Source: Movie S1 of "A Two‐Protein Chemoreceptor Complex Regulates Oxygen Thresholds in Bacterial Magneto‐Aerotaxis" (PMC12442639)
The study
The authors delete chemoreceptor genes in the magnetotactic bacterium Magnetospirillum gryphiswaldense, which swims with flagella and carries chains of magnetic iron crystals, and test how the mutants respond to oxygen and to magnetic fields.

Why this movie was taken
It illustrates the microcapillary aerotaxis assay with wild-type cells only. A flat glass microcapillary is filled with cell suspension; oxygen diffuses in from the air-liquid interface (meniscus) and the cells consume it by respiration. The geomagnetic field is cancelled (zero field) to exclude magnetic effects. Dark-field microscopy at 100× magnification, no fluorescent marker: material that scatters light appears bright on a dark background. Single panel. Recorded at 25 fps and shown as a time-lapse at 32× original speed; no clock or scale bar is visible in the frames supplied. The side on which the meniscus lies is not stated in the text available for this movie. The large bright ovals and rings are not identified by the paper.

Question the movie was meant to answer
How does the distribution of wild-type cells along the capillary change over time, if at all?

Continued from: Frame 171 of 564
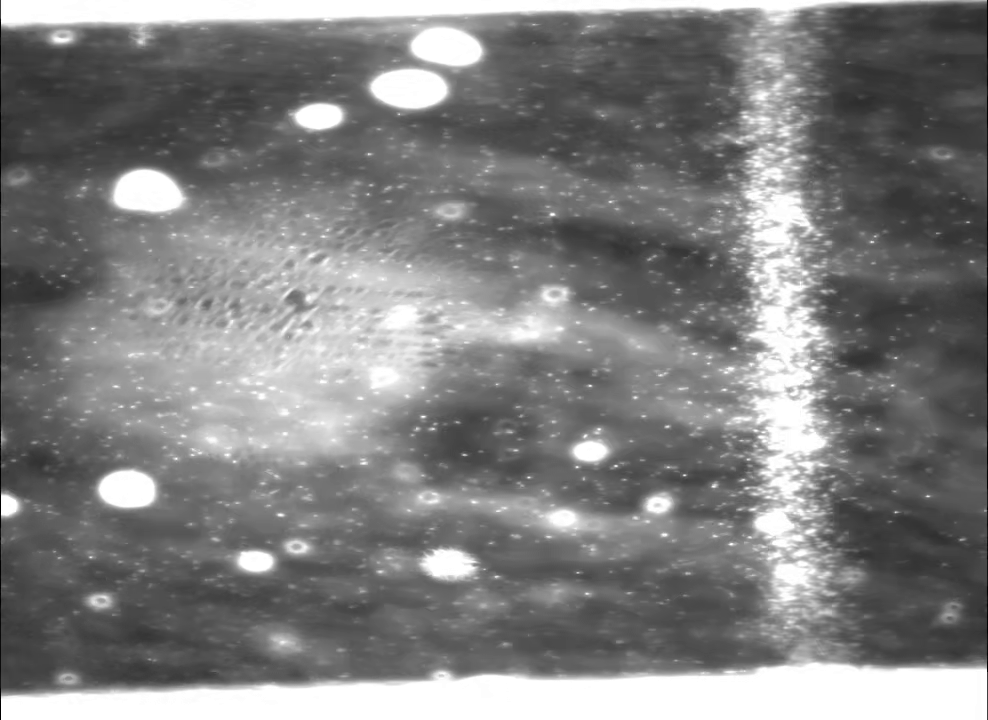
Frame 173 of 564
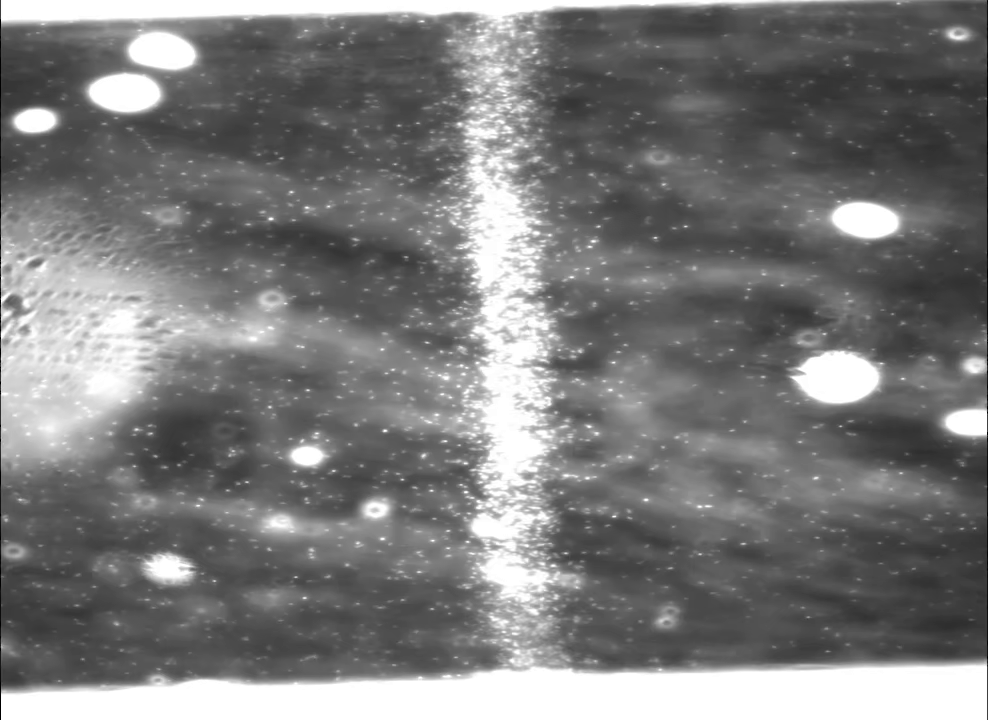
The wild-type cells hold their narrow band with no measurable advance over about 2.6 s. Against the glass marks, the strip gains at most about 1% of the capillary width, less than its ragged edges can resolve. The apparent jump backward is the field sliding. This fits the slow creep seen before and cannot show whether the cells have stopped.

The strip runs nearly straight across the capillary, roughly at right angles to the walls. That is what cells should do if they sense oxygen that varies mainly along the tube and hardly across it.

The newly exposed fluid shows scattered points at least two-thirds of a capillary width ahead of the band, with no meniscus. The sharp drop at the leading edge means most cells turn back there, probably because oxygen rises beyond their preference. The distant points may be unrecruited swimmers, stuck cells or debris. If oxygen comes from that side, its source lies still further on.

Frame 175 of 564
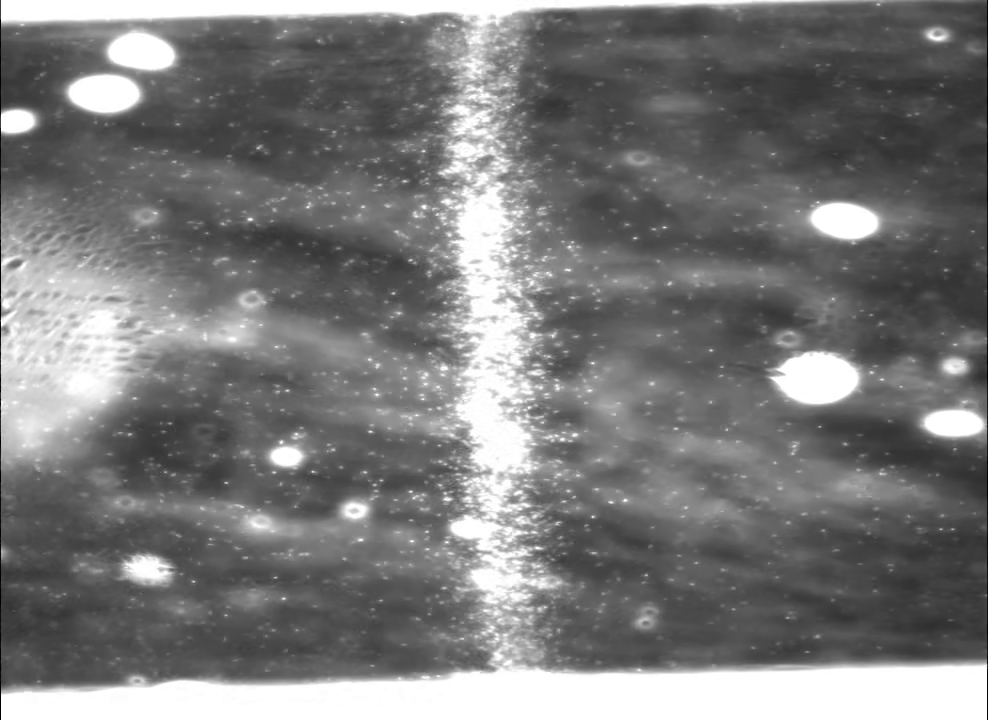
The wild-type cells keep their band while individuals rearrange, and the population moves too little in this interval to show whether it is still creeping. Over about 2.6 s the band gains at most about 1% of the capillary width against the fixed ovals, within its edge flicker. Its apparent retreat is again the field sliding. The recent creep would add no more than that, so this is not evidence of a steady state.

The densest clumps change shape from moment to moment, and the fringe toward the sparse fluid ahead looks slightly looser, with more separate points beside the core. Cells probably overshoot and reverse there, but changing focus could look the same, so I don't read this as the band spreading.

In other work, *M. gryphiswaldense* swims at about 16 to 22 µm/s (PMC4077765), so cells could travel tens of micrometres in this interval. If these cells swim similarly, a band this narrow must be continually maintained by turning cells back, not by cells sitting still. The oxygen source remains out of view.

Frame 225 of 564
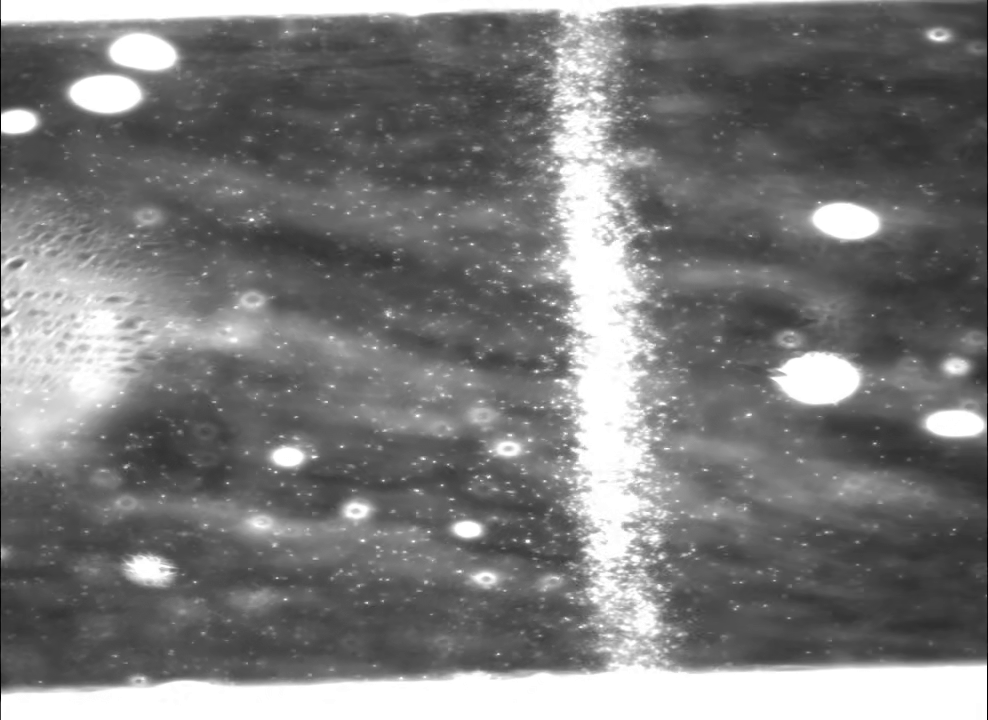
The wild-type band is still migrating while its cells pack more densely. The cells gain about 16% of the capillary width in roughly 64 s while the glass marks stay still, uncovering rings they had hidden. They do not simply continue the earlier creep: both edges set off about one and a half times faster than before the field last slid, then slow by about a third. Oxygen use at the band therefore probably still exceeds supply. Why the pace picked up is unclear. In other work blue light drives this species' band toward the meniscus (PMC13154873), so a change in how the field's light falls on the cells is one possibility. Uneven playback or a small flow is another.

The core fills in and loses gaps without clearly widening, suggesting that cells are still being recruited or better retained. More points lie behind than ahead, possibly late arrivals, though some are stuck.

The cells near the lower wall have moved slightly further, so the band now leans a little instead of crossing at right angles. Uneven cell density or a slightly skewed oxygen supply could tilt the preferred level, and slow flow could also contribute. The meniscus remains out of view.

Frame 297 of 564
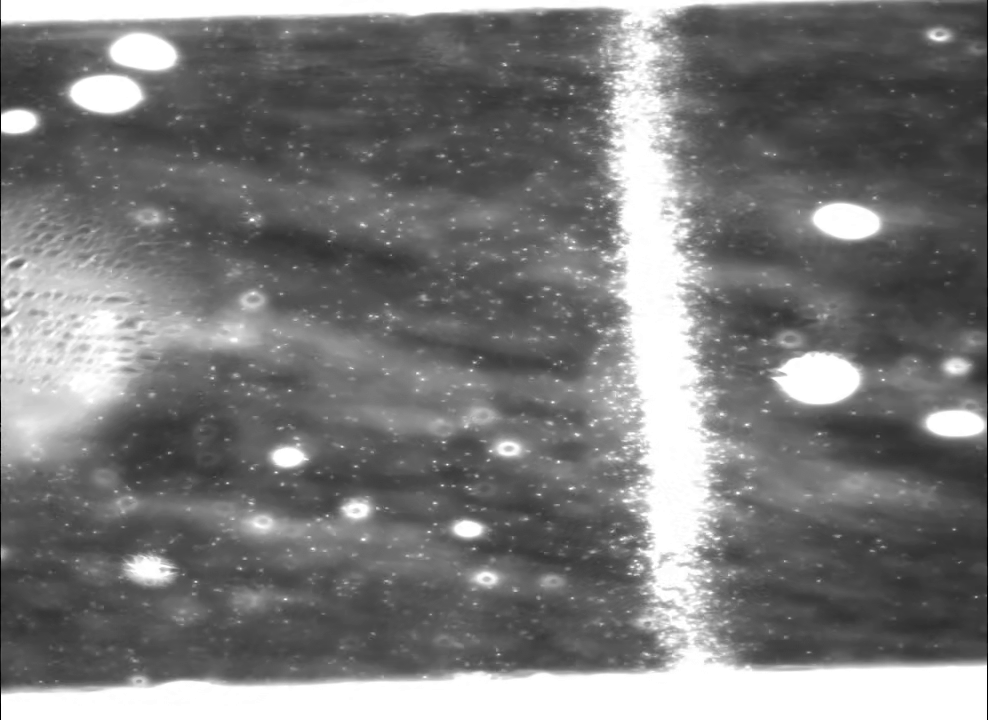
The wild-type band is settling as its cells pack more tightly, consistent with respiration coming closer to balance with oxygen supply. Against the fixed ovals and rings, it advances only about 9% of the capillary width in roughly 92 s, less than half its recent pace, and slows further toward the end without stopping.

The cells have filled most remaining gaps in the core, especially in the upper third, where it was still patchy. The strip stays about equally wide, so cells are probably being recruited or held better by reversals at both edges. The scattered light is saturated there, so the density gain cannot be measured.

The band keeps nearly the same lean while moving. Flow along the tube should bow it progressively, so a slightly skewed oxygen gradient seems likelier. Scattered points remain more numerous behind than ahead. They may include late recruits, cells that do not respond, or stuck material. The oxygen source is still out of view.

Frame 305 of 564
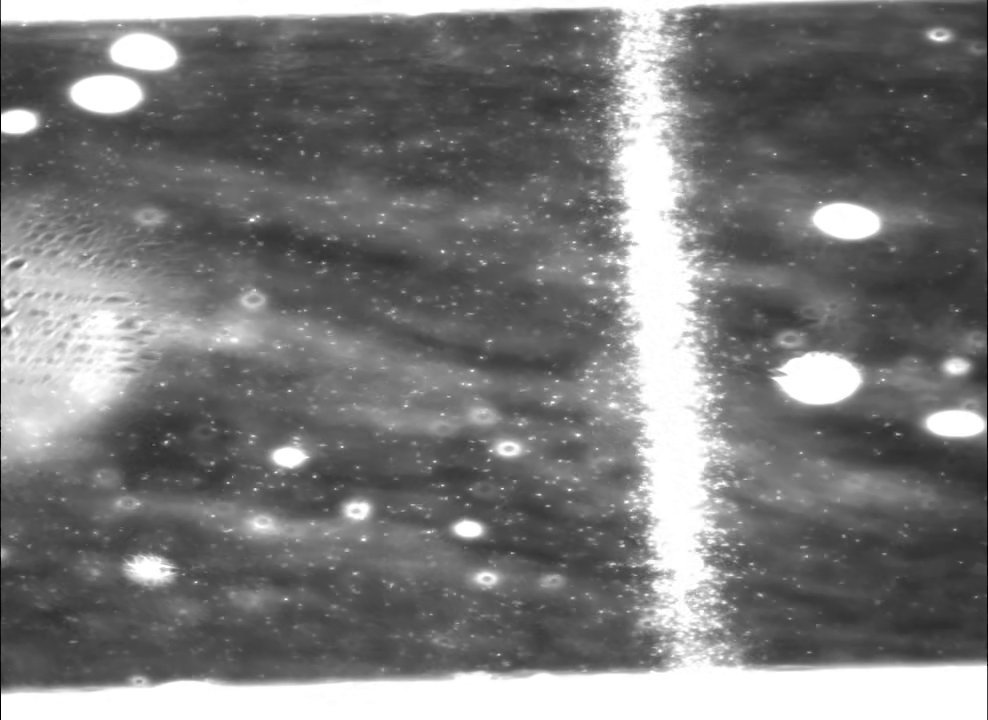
The wild-type cells hold their band in place over about 10 s, with no advance that can be told from the flicker of its edges. Against the fixed rings and ovals, any gain is below about 1% of the capillary width. The slow creep of the last interval predicts roughly that or less, so this neither shows that the cells have stopped nor that oxygen supply and use now match.

The population's stillness contrasts with its members. On both fringes the pattern of single points is redrawn from moment to moment while the saturated core keeps its width and lean, so cells are probably leaving briefly, sensing unsuitable oxygen and reversing back.

Behind the band, roughly seven in ten scattered points also change position while the rest keep theirs. Many of the stragglers are therefore probably still motile, with a sizeable minority stuck. Why the motile ones remain outside is unclear: they may be weak responders, or the oxygen gradient there may be too shallow to guide them.

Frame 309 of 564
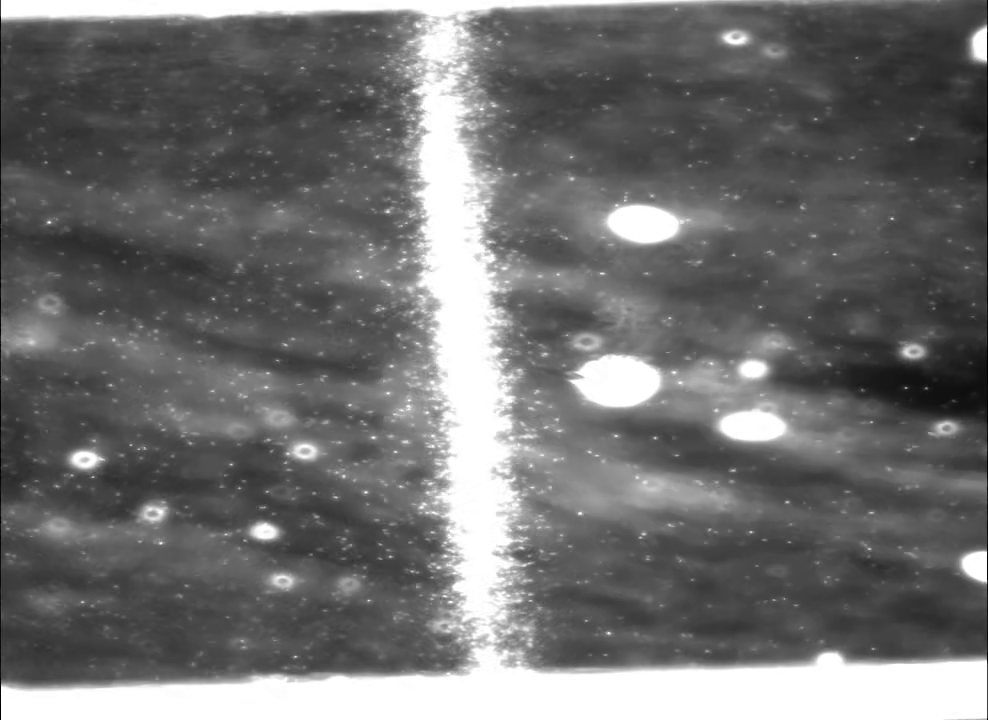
The wild-type cells hold their band with no measurable advance over about 5 s. The dense core keeps its distance from the large oval and from the rings behind it to within about 1% of the capillary width, so the large apparent retreat is only the field sliding. Its width and lean are also unchanged. At the recent creep rate any gain would be too small to detect, so this is no evidence that the cells have stopped.

The slide exposes fluid to roughly three-quarters of a capillary width ahead of the band, still with only sparse points and no meniscus. The cells probably intercept most oxygen diffusing from that side, leaving the fluid behind nearly anoxic. This could explain the more numerous stragglers there, but oxygen is not measured. In other work, *M. gryphiswaldense* respires and forms magnetite at low oxygen, so staying in such a zone would serve both needs.

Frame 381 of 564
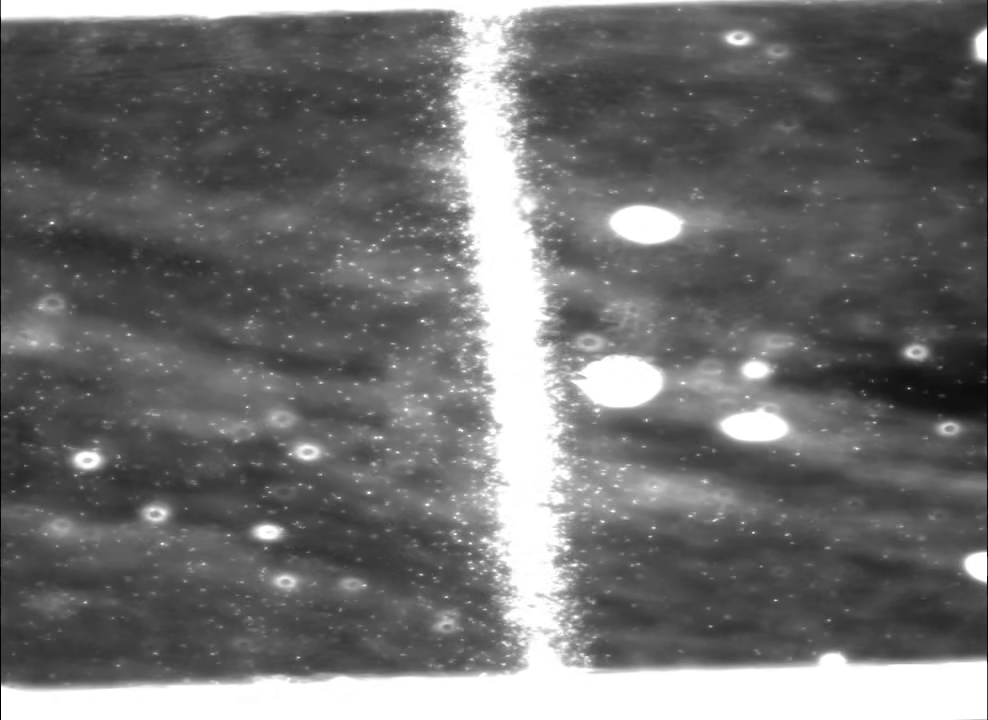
The wild-type cells are still carrying their band forward as they approach a balance with oxygen supply. Over about 92 s the band gains some 7% of the capillary width against the fixed marks, compared with about 9% in the last long interval. It moves slightly faster at first than just before the field last slid, then about 30% more slowly in the second half. The earlier standstills were just intervals too short to reveal this creep. Its front nearly closes the gap to the large oval, while a faint ring near the lower wall emerges behind.

The saturated core broadens by roughly a tenth and the lean increases only slightly, so cells at both edges probably keep reversing fast enough to offset spreading. The broadening would fit a few more cells joining, although some spreading or glare could look the same. A slow final approach makes physical sense: oxygen takes minutes to diffuse a millimetre, so its profile can lag behind changes in respiration. Continued recruitment could also sustain the drift by raising consumption, but stragglers behind do not clearly thin out.

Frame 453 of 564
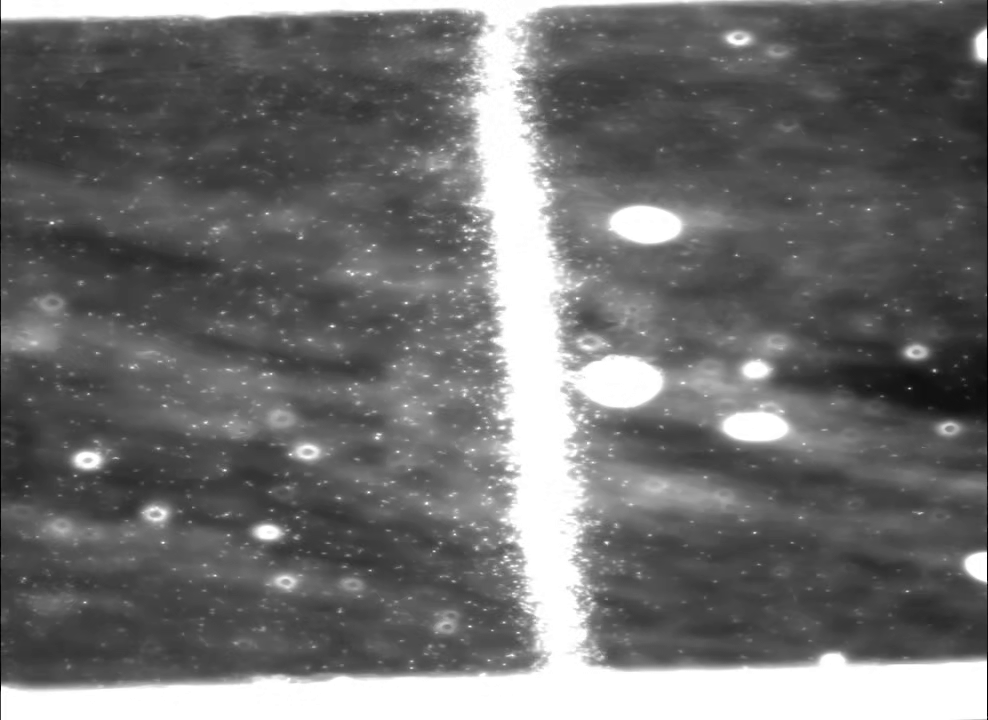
The wild-type cells are now close to a stable position. Their band gains only about 3% of the capillary width against the fixed ovals and rings in roughly 92 s, less than half its previous gain over the same time. Most of that comes in the first half; later movement is nearly lost in edge flicker. The front fringe now meets the tip of the large oval.

The slowing fits oxygen use nearly matching supply. Such a balance would probably correct itself: a band too near the source would receive more oxygen than it respires, pushing the preferred level back, while one too far away would do the opposite. This weakens continued recruitment as a major driver of the drift, though slow recruitment remains possible.

Width and lean persist while single cells in both fringes keep changing position, so settling is not loss of motility. Cells probably still overshoot and reverse. Many stragglers remain behind, and the meniscus is still out of view.

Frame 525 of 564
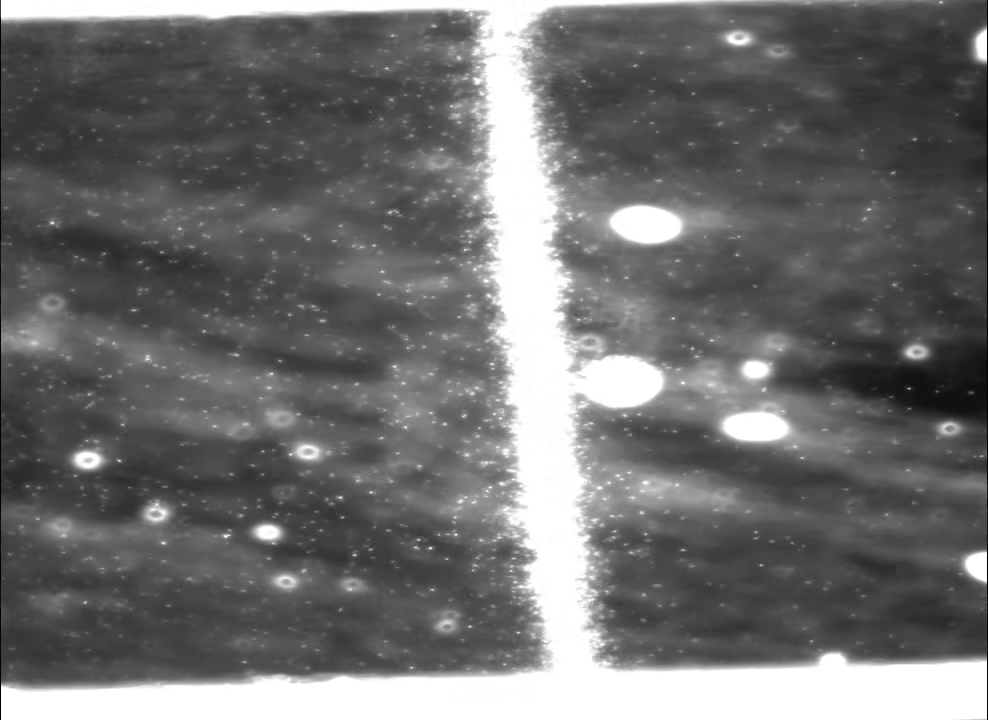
The wild-type cells have now all but stopped migrating as a population, as expected if the band's respiration nearly matches the oxygen reaching it. Against the fixed ovals and rings, the band gains only about 1% of the capillary width in roughly 92 s, compared with about 3% over the previous interval of the same length. That is barely above edge flicker, so a slow residual creep cannot be excluded.

The individual cells have not settled: single points in both fringes keep changing while the core holds its width and lean. Reversals probably keep returning cells that stray, so the balance is dynamic.

Only about 11 minutes have passed since the first frame, whereas in other work this species takes hours to divide. The dense band therefore arose mainly by gathering existing cells, not by growth. Stragglers behind do not visibly thin out, so recruitment from there is now slow at most. The oxygen source remains out of view.

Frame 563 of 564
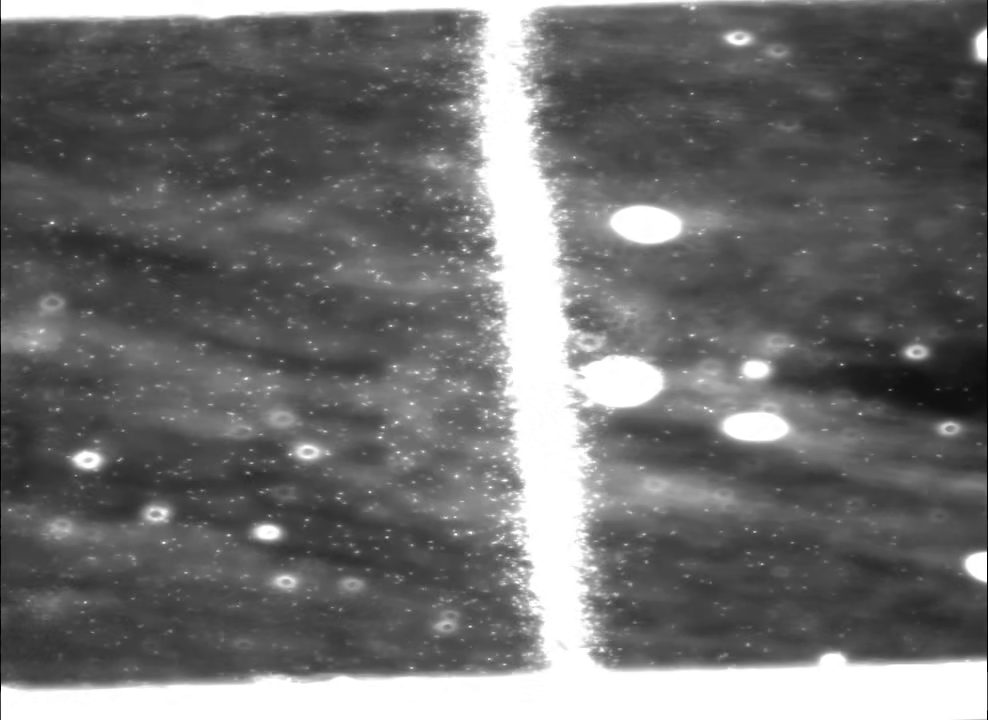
The wild-type cells now hold their band in place over about 49 s, with no advance beyond edge flicker relative to the fixed ovals and rings. The slow creep seen before would add only about half a percent of the capillary width in this time, so it may have ended or merely be undetectable. Core width and lean persist while single points in both fringes keep changing, so cells are probably still swimming out, sensing unsuitable oxygen and reversing back.

Over about 12 minutes, a loose, uneven population has become one narrow band that migrated, tightened and then nearly stopped. That sequence fits cells tracking a preferred oxygen level until their own respiration nearly matched supply. The balance may be only temporary: in earlier zero-field capillaries this species' band had not reached its final position after two hours (PMC4077765). With the field cancelled, magnetic alignment is not needed to form or hold this band. Oxygen was not measured and the meniscus never appeared, so the gradient's direction remains inferred. Many scattered cells still lie behind the band, so gathering is incomplete.

